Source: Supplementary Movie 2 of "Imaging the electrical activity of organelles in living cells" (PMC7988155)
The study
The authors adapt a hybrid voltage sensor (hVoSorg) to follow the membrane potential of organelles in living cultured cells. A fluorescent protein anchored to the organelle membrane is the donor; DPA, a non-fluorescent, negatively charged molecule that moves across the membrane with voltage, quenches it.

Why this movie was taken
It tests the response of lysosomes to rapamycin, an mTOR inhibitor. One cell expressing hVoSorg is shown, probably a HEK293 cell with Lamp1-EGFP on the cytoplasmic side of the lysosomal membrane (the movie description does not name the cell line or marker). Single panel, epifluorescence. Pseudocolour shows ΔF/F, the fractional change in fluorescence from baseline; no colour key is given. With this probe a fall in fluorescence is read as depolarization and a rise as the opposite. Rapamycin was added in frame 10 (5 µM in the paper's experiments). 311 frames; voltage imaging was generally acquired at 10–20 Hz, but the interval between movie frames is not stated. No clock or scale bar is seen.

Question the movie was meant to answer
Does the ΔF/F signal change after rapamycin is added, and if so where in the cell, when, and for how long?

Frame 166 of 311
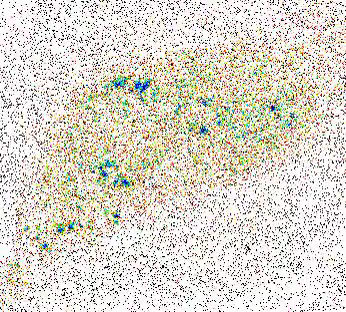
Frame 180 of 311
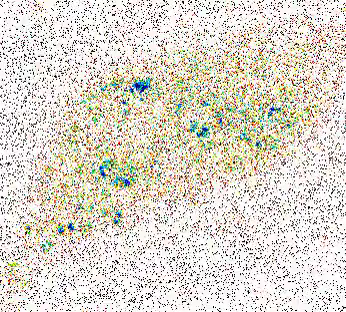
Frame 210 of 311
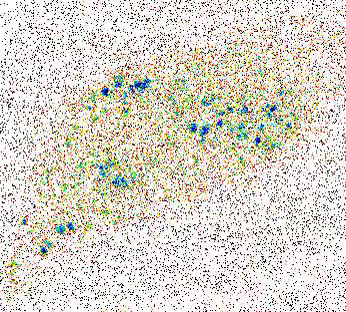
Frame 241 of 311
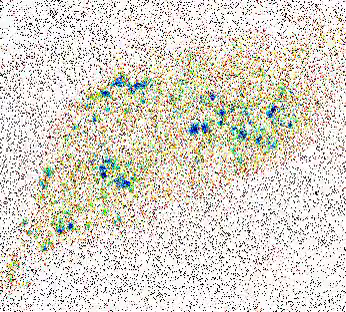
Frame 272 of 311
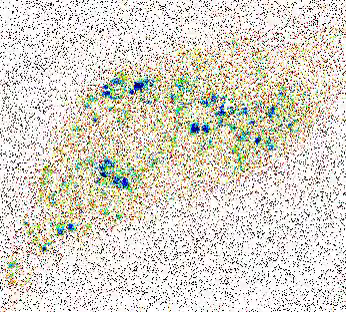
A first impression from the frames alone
Late 'new' foci may be slow in-place ramps rather than late recruitment. In the close-ups, a faint diffuse patch at nearly one place recurs from about frame 169 to 249 and contains compact deep foci by about frames 284 to 311. The far-half and interior zones likewise shift diffusely long before they look punctate. Many sites may therefore start at similar times and fall at different rates, with the apparent spread being sites crossing the noise level one by one. That would change the biology from sequential recruitment to a shared onset with lysosome-specific rates. Slow bleaching or slow departure of organelles could produce similar ramps.

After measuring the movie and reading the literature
Late lysosome spots do not share one onset
In one rapamycin-treated cell, 40 of 91 late dark spots stay flat and then change at their own times instead of drifting from a common start, but the movie appears to show only the size of a change and not its direction, so voltage changes cannot be told from lysosomes that moved.

Are the late foci in this rapamycin-treated cell newly recruited lysosomes, or lysosomes that began to change together and became visible one by one? The decisive test, signed raw fluorescence of tracked lysosomes with a vehicle control, cannot be run here.

I traced 91 final foci in the one cell from frame 1. Part of the reader's description holds. The far zone is diffusely changed by frames 51-100, before compact spots form there, and 39 of 91 sites prefer a shared start. But 40 of 91 reject any onset between frames 10 and 30, and 12 are undecided. The late starters begin around frames 100 to 250, and most then fall over tens of frames; only 11 of the 40 do so within 30. Synthetic shared ramps were never mistaken for late ones, and synthetic late ones were all recovered. So these are a mixture: shared onset for some sites, delayed onset for others, and few true steps.

The movie itself adds a deeper doubt. It seems to show how much a pixel changed, not in which direction. In both movies the white pixels drop abruptly between frames 20 and 21 as expected if frames 1-20 are the baseline and absolute differences are shown. A signed display would also raise pixel correlation there by 0.04 to 0.06 even after video compression; the observed rise is 0.0001 to 0.006. No spot of opposite sign was found. Not everything fits perfectly: the small correlation rise is not zero, and the low baseline readings at future foci in Movie 1 are weak in the main movie. I put rectification at about 88%. The mixture does not depend on it, since a signed reading rejects shared onset at still more sites.

With the sign lost, a lysosome that moves by its own width would appear as two dark spots. In the digitonin movie close pairs do change together (28 pairs, 0.335 against 0.005 by chance). In the rapamycin movie this is borderline (30 pairs, 0.12 against 0.01, p=0.049), and a gap-depth test was at chance in both (15/30, 13/28). Rebounds at 20 of 91 sites fit organelles leaving and returning, but also repolarization. Movement as a major contributor here is therefore an even bet, not a result.

The paper already plots a shared onset with different depths for two lysosomes, and judged lysosomes immobile enough to skip movement correction. Its quantitative figures rest on separately measured signed traces and are not tested here. The reader's idea is true for a subset, wrong as a general account, and cannot be read as voltage from this movie alone.

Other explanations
1. Shared onset with site-specific slopes for all sites (the reader's claim). For: 39/91 sites prefer it; early diffuse patches; Fig 5b shows it for two lysosomes. Against: 40/91 reject it after rectification is modelled. As a universal account 7%; for a subset about 60%.

2. Staggered lysosomal depolarization. For: delayed falls at 40/91 sites. Against: the sign is not shown, 20/91 sites rebound, and Fig 5f traces begin soon after the drug. Main cause of the late foci: about 25%. It can coexist with movement.

3. Bleaching. Background drifts about 0.16 z in all, foci 1-3 z at different times. Below 3% as cause of the late foci.

4. Whole-field drift or focus change alone. Against: onsets spread over frames 100-250 with no detected spatial order (nearest-neighbour difference 66 vs 72 by chance, p=0.23; rho with x 0.17, p=0.23; signed-display fit). 5%. Local focus change stays open.

5. Signed display with a ceiling at zero. Against: checks. About 10%. If true, more sites (51-64/91) reject shared onset, so the kept claim does not depend on rectification.

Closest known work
Nearest: PMC7988155 (source, opened): same experiment; Fig 5b already shows two lysosomes with a common onset and different depth. What is left as new is only a population count (40/91 not shared) and the apparent loss of sign in the movies.

PMC6528971 (opened): rapamycin directly activates TRPML1, not TPC2, by whole-endolysosome patch clamp. A possible channel basis for differences between lysosomes; no per-lysosome voltage onset in intact cells in the passages read.

PMC13258988 (opened): perspective saying fractional fluorescence mixes several signals; not about lysosome movement.

Abstracts only: PMC6224482 (motion artefacts in cardiac optical mapping); PMC8316374 and PMC12864862 (lysosomes move, perinuclear ones less). No paper found that separates onset from slope of rapamycin voltage responses per lysosome; the search was limited to titles and abstracts.

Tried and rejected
Per-pixel colour decoding with Movie 1's colour bar was biased by chroma subsampling, so near-white fraction was used for traces and the red channel as a check. The signed-display fit (64/91 reject) was replaced once rectification was found; the count fell to 40/91. A dispersion test that assumed a 10-frame baseline was inconclusive; repeated with 20 frames and then with a codec control, because compression could have hidden the signed signature; it did not, although it reduced the expected size. Gap-depth test for dipoles: at chance, counts against a clean dipole proof. Synchrony of close pairs in the main movie: borderline, p=0.049. Spatial ordering of onset: not significant. Three positive spots vanished when compared with early frames. Not run: fitting of onset models in Movie 1.

